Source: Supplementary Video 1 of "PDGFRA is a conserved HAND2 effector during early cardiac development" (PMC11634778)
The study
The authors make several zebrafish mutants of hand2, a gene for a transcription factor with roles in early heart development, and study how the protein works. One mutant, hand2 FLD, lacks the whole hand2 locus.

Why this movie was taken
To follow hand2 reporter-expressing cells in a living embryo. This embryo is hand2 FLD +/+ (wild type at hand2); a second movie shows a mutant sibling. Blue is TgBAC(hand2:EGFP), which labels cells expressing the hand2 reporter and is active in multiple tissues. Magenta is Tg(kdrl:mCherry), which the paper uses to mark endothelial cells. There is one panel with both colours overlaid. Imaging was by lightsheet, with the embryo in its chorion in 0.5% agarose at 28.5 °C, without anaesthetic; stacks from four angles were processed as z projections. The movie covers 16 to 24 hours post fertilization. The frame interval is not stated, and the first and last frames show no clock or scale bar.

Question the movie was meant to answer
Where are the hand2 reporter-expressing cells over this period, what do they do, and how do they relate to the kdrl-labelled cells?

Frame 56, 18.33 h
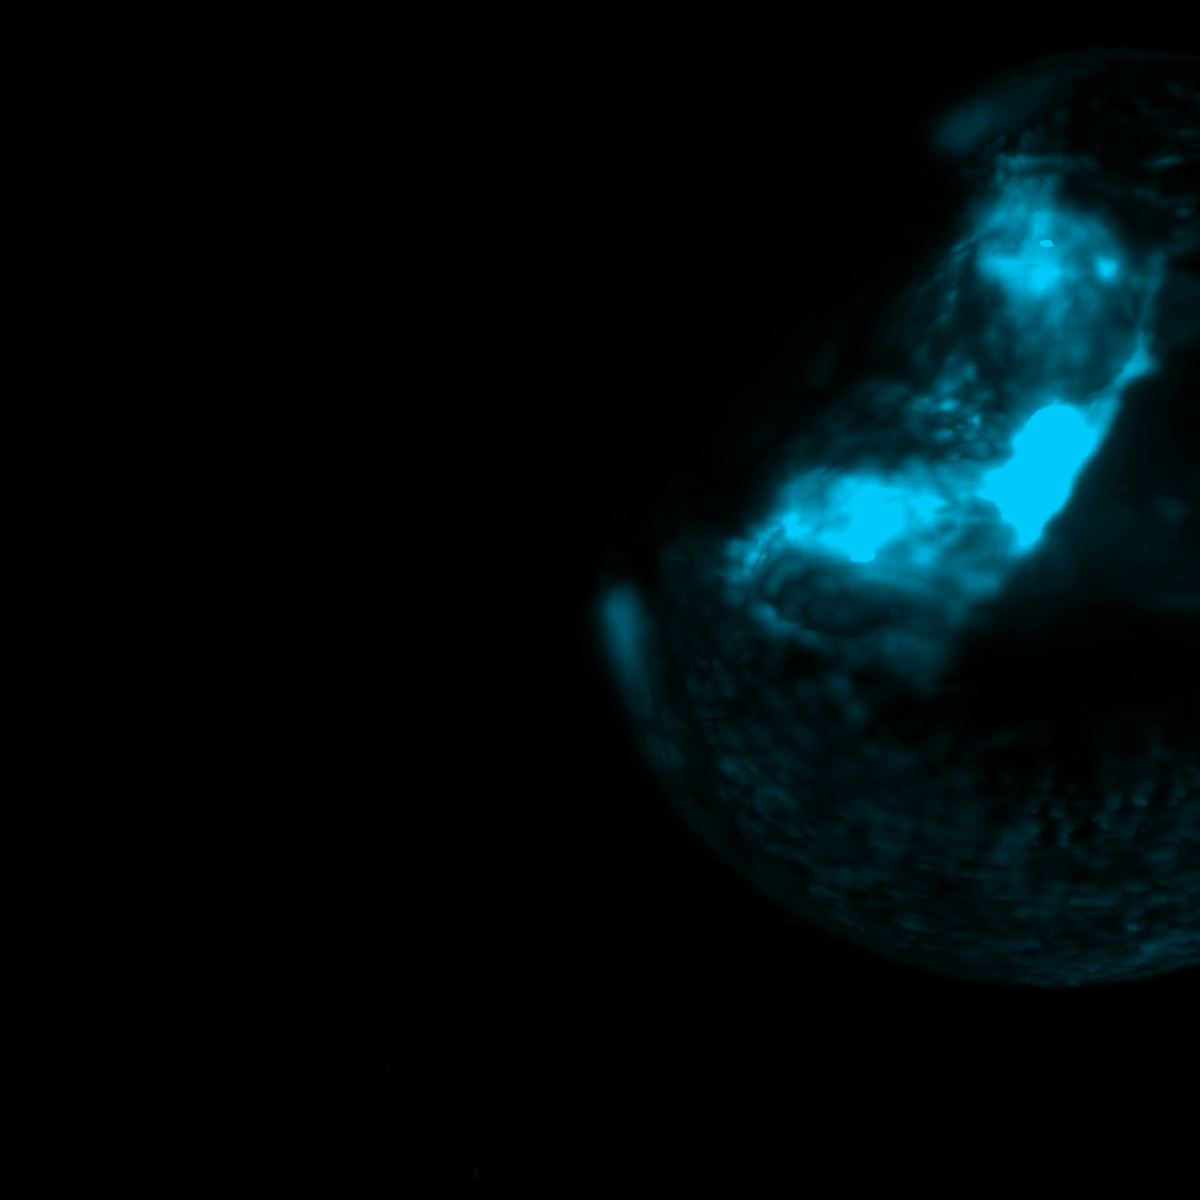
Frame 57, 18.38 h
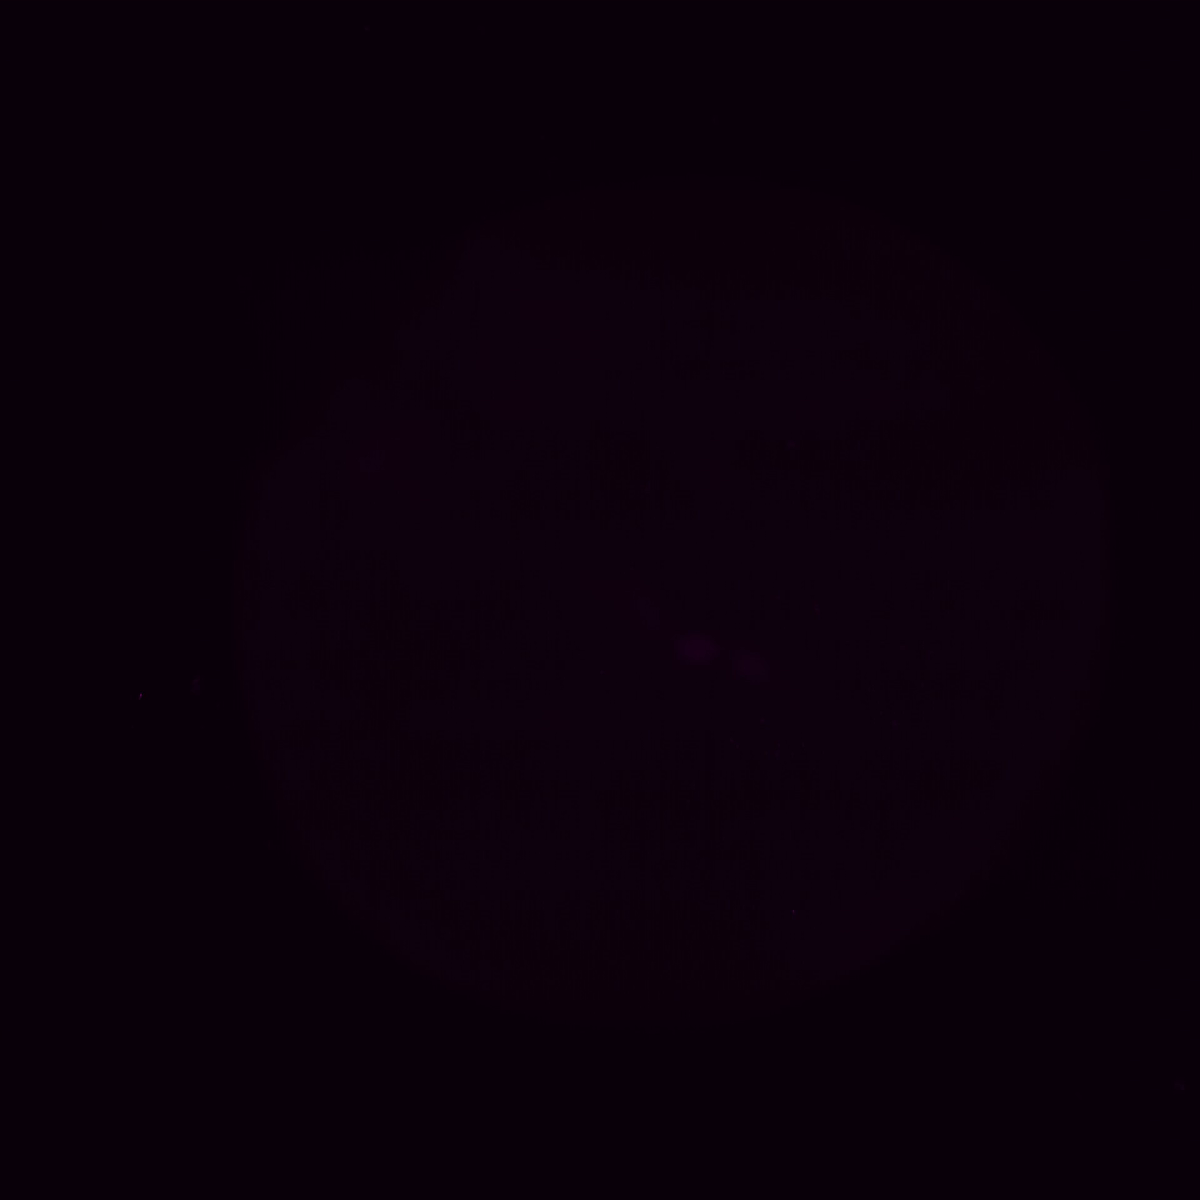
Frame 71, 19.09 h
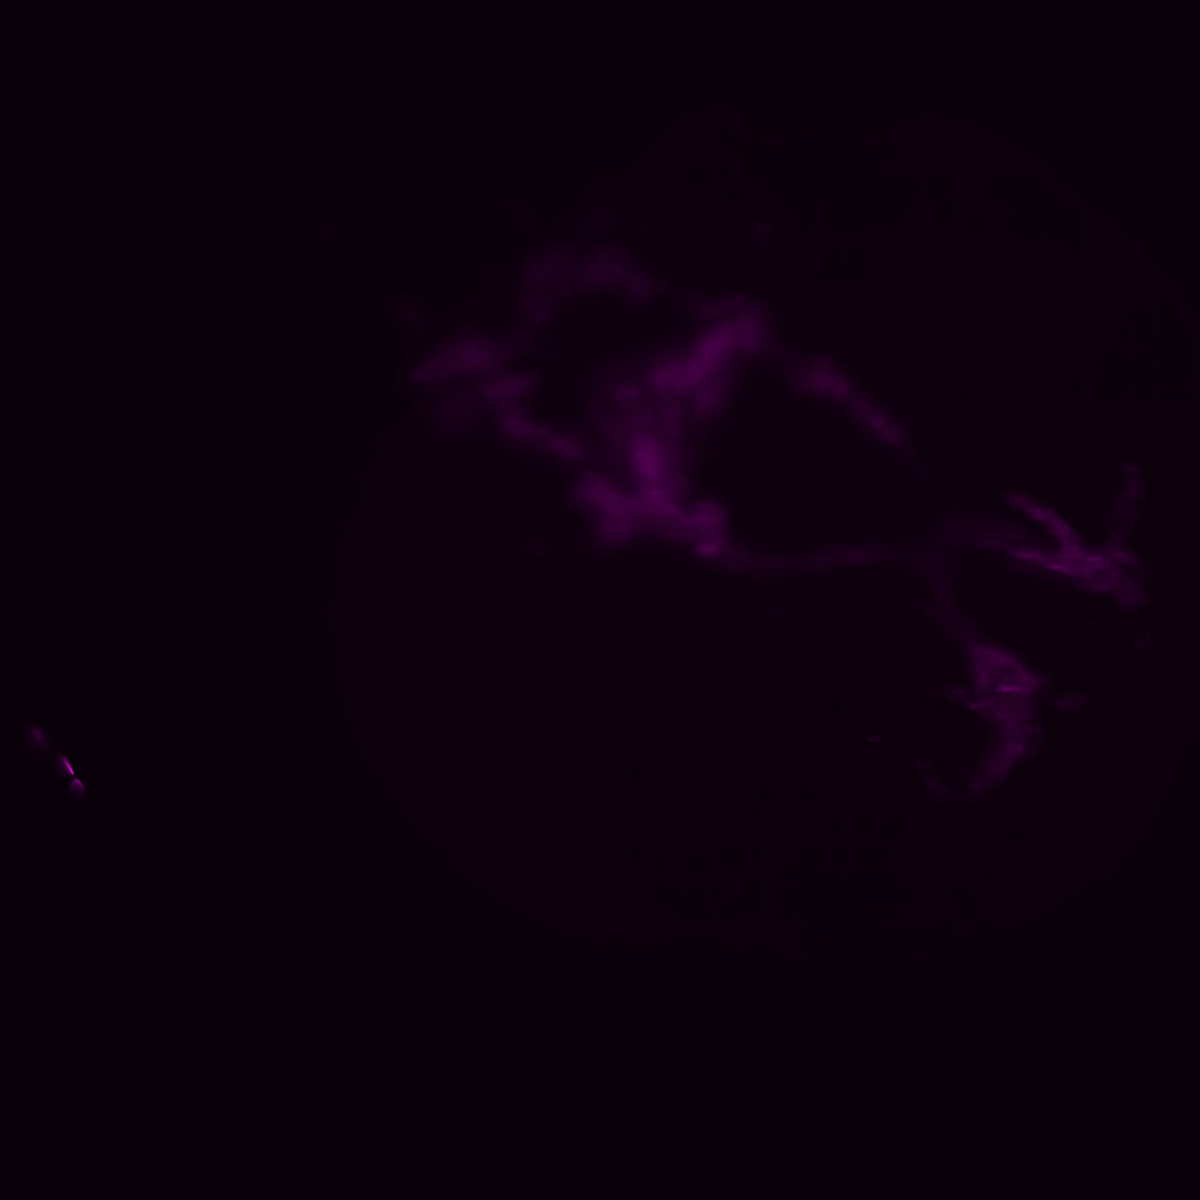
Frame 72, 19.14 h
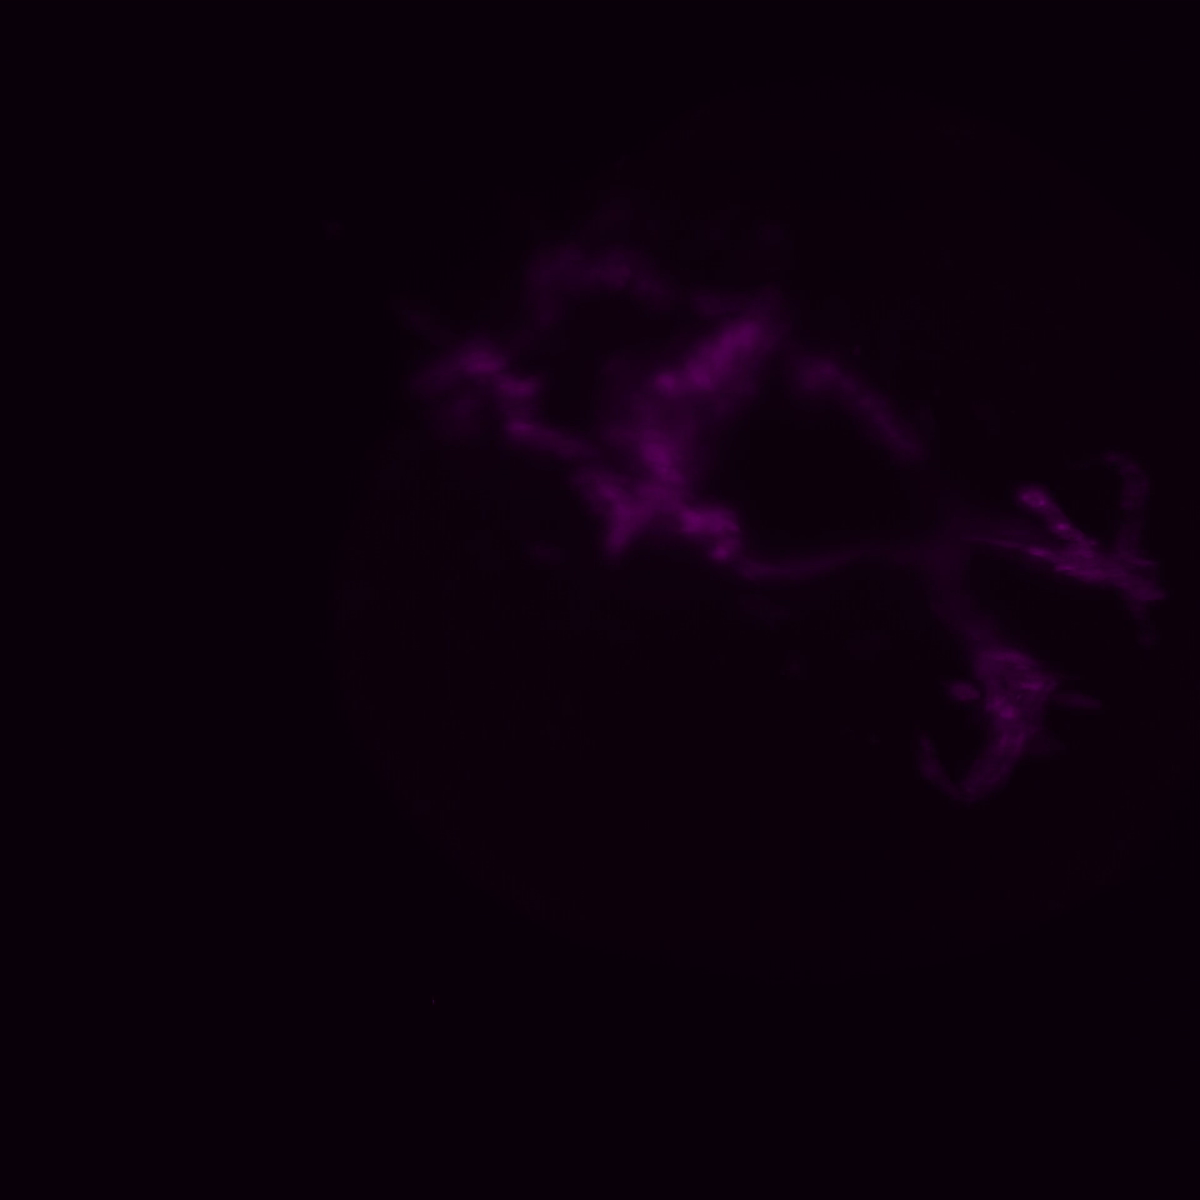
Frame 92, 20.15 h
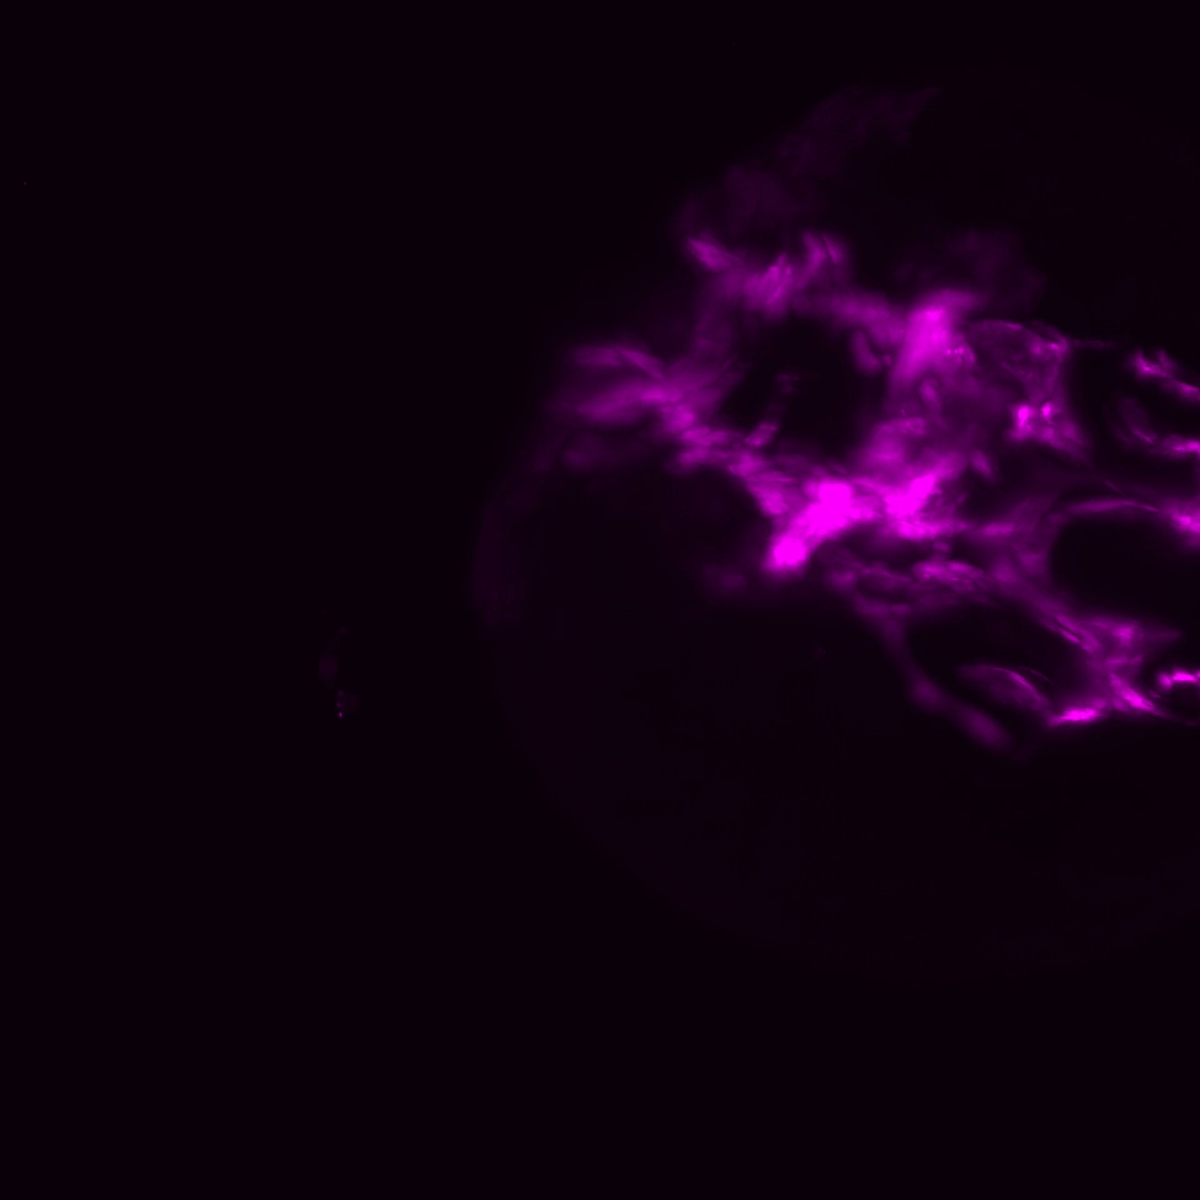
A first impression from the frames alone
The first cranial endothelial cords fade or break up while the band at heart level gains cells. Seen: both cords are continuous or nearly so by frames 71-72. By about frame 82 the cord on one side is reduced to a stub with scattered cells and sprouts nearby, and its partner is a faint line. Over the same frames the transverse band brightens and fills. In the overlay pass the same cord is visible near frame 131 and largely replaced by scattered cells near frame 136. The fading is notable because maturing mCherry should make existing cords brighter. Known: in zebrafish, endocardial precursors arise in rostral anterior lateral mesoderm, head-ward of the hand2 domain. Inference: the cords may be transient migration tracks whose cells feed the heart-level band, or the lateral plexus, before a definitive vessel replaces them. The notes describe plexus growth but not this loss. Rotation carrying the cords deeper is the main alternative.

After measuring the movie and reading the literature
Early head vessel cords mostly persist, not dissolve
Two early vessel cords joining the heart region to the front of the head look as if they fade in one fish embryo, but measurement shows one getting brighter and the other keeping a short dim stretch that merely fails to brighten while everything around it does.

Depth, cell movement and cause could not be tested in these projections. One control also came out against me: when I faded part of the lower cord artificially, the trace missed the fade until only 20% of the signal was left. It can exclude a near-total loss, not a partial one.

At 17-18 hpf the wild-type embryo has two kdrl-labelled cords running from the endothelial band between the hand2 domains to a rostral junction. The reader thought both faded by frames 82-86 and might feed the band. The file is one 56-frame sequence shown three times, so the overlay recurrence is not a replicate, and these frames are about 18.2-20.2 hpf.

I traced four cords in two embryos. None of the 4 shows a sustained fall. The wild-type lower cord brightens at its median (7.6 to 46.7) and at its weakest point (4.8 to 37.3) from frame 66 to 86. The wild-type upper cord has a weak link, present from frames 66-68, that stays near 5 until frame 78 and then rises under overlying strands. Its stub stays bright. The true part of the observation is a short stretch that does not brighten with its neighbours.

Why it does not is untested. The band end moved 188 px and the junction 84 px, so the cords shorten in the image, through rotation or real convergence. I had used the blurred gap as a sign of depth, but the stub and lower cord widen too, so I withdraw that.

In the mutant sibling, both arms remain recognisable to about frame 82. One of the two dips briefly, from 8.1 at frame 75 to 3.3-4.1 at frames 79-80, where a gap and a fine parallel strand are seen. Its heart-to-junction distance does not shorten (305 to 311 px), so foreshortening does not explain that dip. It is one cord, a few grey levels, and signal returns, perhaps by overlap. The other arm was weak from the start.

Transfer into the heart band is not supported. The band's share of red signal does rise, from 0.39 to 0.50, but all red rises, no cord empties, and published endocardial migration is earlier.

The nearest opened paper, PMC5405983, describes carotid arteries already joined to rostral arterial clusters at 18 somites, with the lateral venous cluster following. Matching those vessels to these cords is inference. The source paper does not discuss the cords in the text passages, supplement or five figures I opened. The reported loss is not supported; only a possible brief local parting in one mutant cord is left as new.

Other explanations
1. Local remodelling at one weak link, about 18.6-19.4 hpf. For: mutant left arm falls from 8.1 to 3.3-4.1 over f75-80, stable to end-point jitter at f75-79, with a gap and a thin bright filament beside it, and without shortening. Against: 1 of 4 cords; a few grey levels; signal back to 6.4 at f82 (perhaps overlap); wild type shows no fall. About 25%.
2. Cords are migration tracks emptying into the heart band. For: band share of red rises 0.39 to 0.50. Against: 0 of 4 cords show a sustained fall; no cell followed; published endocardial progenitors bud at 12 somites, reach the midline by 15 somites and have fused by 20 somites. About 5%.
3. Cord cells disperse into the lateral plexus. For: plexus strands appear beside the cord. Against: they first appear as separate faint strands while the stub is intact, and published imaging describes the lateral venous cluster arising from the midbrain organizing center. About 5%.
4. Bleaching, splice or saturation inside f57-112: means rise smoothly and saturation is negligible to about f88, so excluded as a cause of fading.

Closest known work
PMC5405983 (opened by passages, its figures not viewed) is the nearest: flk1:EGFP time-lapse from 18 somites in which primitive internal carotid arteries have connected with the arterial cerebral clusters on both sides, and the lateral venous cluster appears afterwards. Same: paired cords joined to a rostral cluster, then lateral vessels. Differs: no fading or break in the passages read. Left as new: only a possible brief parting in one mutant arm. PMC9148566 (opened by passages): endocardial progenitors bud at 12 somites, fuse by 20 somites, vascular progenitors stay lateral; bears on the migration idea, does not describe the cords. Proulx et al. 2010 was met only as cited; not opened.

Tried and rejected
Withdrawn: blur as evidence of depth, since stub and lower cord widen too and the gap width becomes unreliable. Withdrawn: projection as an established cause. Discarded: unconstrained upper-cord trace at f75-79, which jumped to the lower cord, replaced by a corridor. Overlay pass as replication: rejected. Mutant right arm: low from the start and, at its weak end, it does not keep up with its own median (6.1 to 17.4); dips at f78 (3.3) are within its jitter from frame to frame, so not counted as a break. Positive control: only an 80% fade was detected. Late upper-cord values (f80 on) include overlying strands. Cell tracking and depth cannot be done on projections.

